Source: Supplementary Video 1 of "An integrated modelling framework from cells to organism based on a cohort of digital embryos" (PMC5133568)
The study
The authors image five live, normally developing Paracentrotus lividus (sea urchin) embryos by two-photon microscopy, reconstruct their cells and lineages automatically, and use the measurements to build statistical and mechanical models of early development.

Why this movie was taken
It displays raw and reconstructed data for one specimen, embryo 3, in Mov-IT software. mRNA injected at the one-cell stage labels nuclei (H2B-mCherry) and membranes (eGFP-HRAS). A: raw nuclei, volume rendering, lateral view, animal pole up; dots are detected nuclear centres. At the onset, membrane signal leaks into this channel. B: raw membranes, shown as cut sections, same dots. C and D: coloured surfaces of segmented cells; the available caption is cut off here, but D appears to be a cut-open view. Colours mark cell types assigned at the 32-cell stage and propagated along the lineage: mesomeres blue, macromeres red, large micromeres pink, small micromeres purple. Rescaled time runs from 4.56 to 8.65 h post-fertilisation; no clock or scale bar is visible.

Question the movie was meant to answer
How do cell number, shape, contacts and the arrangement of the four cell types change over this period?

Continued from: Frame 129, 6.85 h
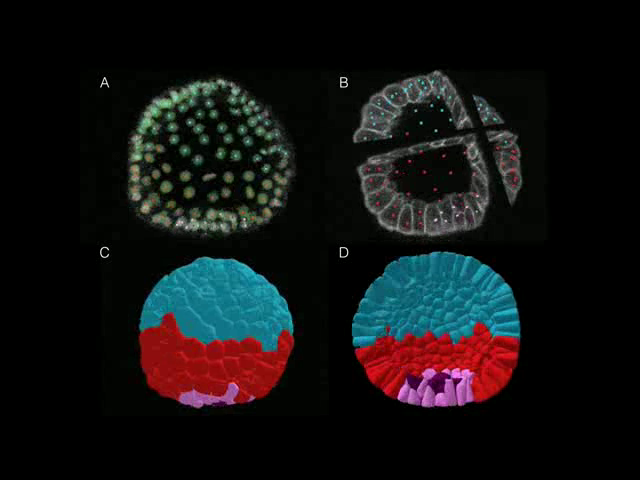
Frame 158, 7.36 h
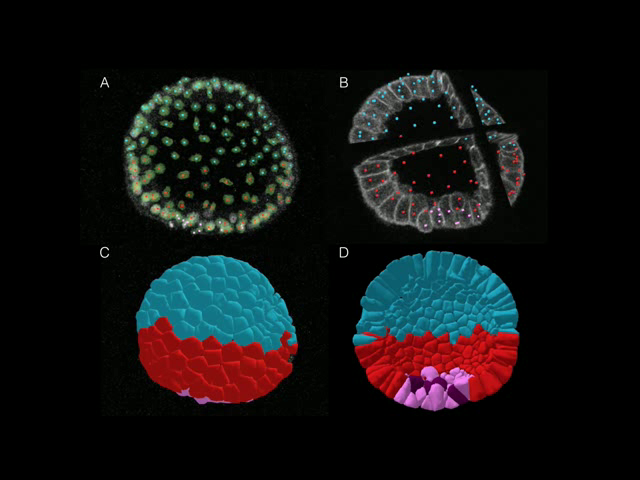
The delayed central cells now divide, and mitosis spreads through the mesomeres. The central macromere descendant enters anaphase near 6.95 h: its H2B-mCherry bar becomes two parallel masses stacked along the animal-vegetal axis, perpendicular to its parent's division, which round into small daughter nuclei by about 7.08 h. Neighbouring macromere descendants still hold irregular, condensed chromatin. Its parent split near 6.10 h, so this cycle lasted about 51 labelled minutes against roughly 41 before, strengthening the case for slowing.

Several mesomere nuclei become bars by about 6.99 h. At 7.10 h mesomeres on one flank hold smaller, closely spaced nuclei, probably new daughters, while central ones remain elongated or clumped, so timing also varies around the circumference.

At the vegetal pole, a rounded cell, probably a large micromere, bulges outward from the otherwise tightly packed wall, perhaps rounding for mitosis, though I see no division. The blastocoel stays enclosed.

After 7.10 h the nuclei and membranes do not change at all, and the reconstruction stops by about 7.19 h. Anaphase normally takes minutes and cells here are at several mitotic stages, so this is a held image, not mitotic arrest.

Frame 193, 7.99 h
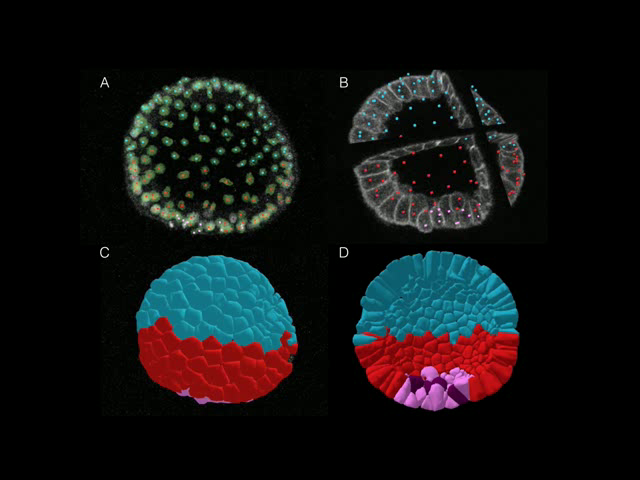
The embryo shows no visible progress: the same mesomeres hold elongated or clumped chromatin, the rounded cell, probably a large micromere, still bulges from the vegetal pole, and every cell contact is unchanged. Since condensed chromosomes would normally separate within minutes, nearly an hour without change in cells at several different mitotic stages fits a held image, not mitotic arrest. The embryo's own behaviour over this interval is therefore unknown.

This also weakens my timings. If the held image closes the movie, it may show the embryo near 8.65 h rather than 7.10 h, and the labels would then compress real development. The cycle lengths I gave, roughly 30 to 51 labelled minutes, would be underestimates. Their relative lengthening should stand, because new nuclear images arrived at an even pace up to 7.10 h: the central macromere lineage took 14 recorded images for one cycle and 17 for the next.

The preserved state is a closed, single-layered wall around the blastocoel, with mesomeres above macromere descendants and the micromeres still clustered vegetally.

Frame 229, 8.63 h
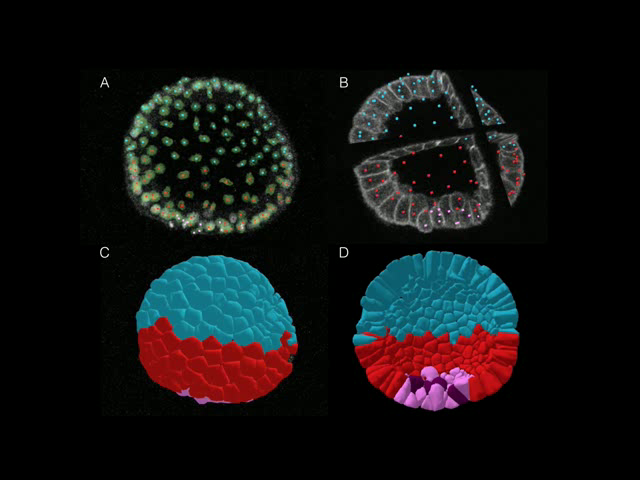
The embryo again shows no change: the same mesomeres and macromere descendants keep their condensed or elongated chromatin, and the vegetal cell still bulges. The hold has therefore lasted more than an hour and a half, so this is most likely the last recorded state, near 8.65 h, and not an arrested embryo. If the roughly 2.3 labelled hours of real change span the whole recording, my 30- to 51-minute cycles were probably closer to 55 to 90 minutes; the lengthening itself still stands.

Across the movie, repeated cleavage in the plane of the wall has turned bulging, loosely joined cells into many smaller, tightly packed polygons and wedges around one blastocoel. The mesomere and macromere territories meet along a jagged but largely unmixed border, as expected when daughters stay beside their sisters instead of migrating. Small micromeres remain among the large ones at the vegetal pole, with no division clearly seen; in sea urchins they divide once within the vegetal plate (PMC4621380). Gastrulation movements have not begun.

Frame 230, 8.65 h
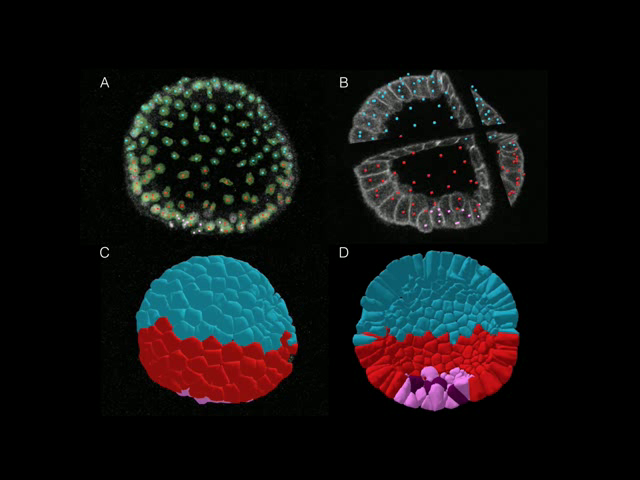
The embryo shows no change over this last minute or so: its chromatin shapes, membranes and cell contacts are all the same, as expected if the final recorded state is still being held. This says nothing new about cell-cycle timing.

That state does show how far development has gone. The embryo is still a blastula, with one layer of wedge-shaped cells around a blastocoel that looks empty in the cut membranes. The large micromeres remain within the vegetal wall, so their descendants have not visibly begun the ingression known from later stages, when they leave the epithelium to become skeletogenic mesenchyme. Some mesomeres and macromere descendants still hold elongated or clumped chromatin beside neighbours with round nuclei, so asynchronous cleavage was probably still under way when recording ended.

The conversion to 55- to 90-minute cycles assumes that the moving part of the movie covers the whole recording. The lengthening is safer, because the images advanced evenly, but it still assumes a constant recording interval.

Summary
This sea urchin embryo divides a fixed mass of cytoplasm into ever smaller cells and seals them into an epithelium. At 4.56 h, bulging mesomeres and macromeres in mitosis loosely enclose the blastocoel. They complete the probable sixth cleavage by about 4.99 h, and the large micromeres appear to follow near 5.04 h.

Further rounds run at about 5.22–5.60 and 5.81–6.27 h, and another begins near 6.52 h and is unfinished at the end. Flank macromere descendants lead these later rounds and central cells lag, but the leading flank is not always the same one, and cells within a tier differ. In each cycle chromatin condenses, cells round and contacts loosen; then nuclei re-form and cells flatten together, probably through falling cortical tension and renewed adhesion. Visible chromatin separations lie in the wall, so it gains cells without gaining a layer.

By 6.27 h cut mesomeres are narrow wedges. The nuclei and membranes stop changing at 7.10 h because one image is held to the end, so labelled times and cycle lengths are uncertain. The cycles do lengthen: a central macromere lineage takes about 41 labelled minutes between anaphases (5.42–6.10 h), then about 51 (6.10–6.95 h), with images arriving at an even pace. No ingression or gastrulation is seen.

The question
Partly answered. Cell number rises greatly: in the lateral nuclear view about 28 nuclei are distinguishable in interphase at 5.11 h, about 40 at 5.72 h and about 70 at 6.47 h, all undercounts because nuclei at the edge overlap. Central nuclei shrink with each round, to a little over half their 5.11 h diameter by 6.40 h. Cells change from near-spheres to tightly packed wedges, and gaps between neighbours mostly close (5.22–6.27 h). The outline's mean radius grows by about 5–10% between 5.11 and 7.08 h without cell growth, so the blastocoel probably expands. The four types keep their animal-vegetal order, with a jagged, largely unmixed mesomere–macromere border. Small micromeres stay among large ones without clear division.

Cell contacts are answered least well, because abrupt reconstructed boundaries often reflect segmentation and the reconstructions start later than the raw views. Type labels are inherited, so they show lineage position, not fate. The held ending leaves late changes unresolved.

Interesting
1. The lead changes sides. A macromere descendant on one flank divides first at 5.22–5.33 h, but the opposite flank, which split by 5.40 h, leads the next two rounds (5.81–5.90 and 6.52–6.70 h). That flank's cycle took about 31 labelled minutes against about 38 for the first leader, so cells may differ in cycle length, perhaps through cell size or position; uneven imaging or light damage could also contribute. I am fairly sure of the order, but not its cause. Lineage-resolved timing and cell volumes in all five embryos, with rotated imaging, would test this.

2. Sister mesomeres divide at right angles to each other. Central mesomeres separate chromatin along the animal-vegetal axis near 5.47 h; near 6.10 h their vegetal daughters divide around the circumference, while their animal daughters divide along the animal-vegetal axis again by 6.19 h. A strict alternation of axes therefore fails here. Cell shape or contacts with the macromere border may set the axis. I am fairly sure for these few cells. Spindle angles could be compared with cell shape across lineages, then in gently compressed embryos.

3. Mitosis disturbs the wall less each round. Outline roughness peaks at about 4.0% of the radius at 5.40 h, 2.6% at 6.01 h and 1.6% at 6.70 h, and returns to about 1% between the later rounds. Adhesion or the hyaline layer may have strengthened, although smaller, less synchronous cells could suffice. I am fairly sure of the change, less of its cause. Junctional laser cuts and cadherin or hyalin disruption could separate these.

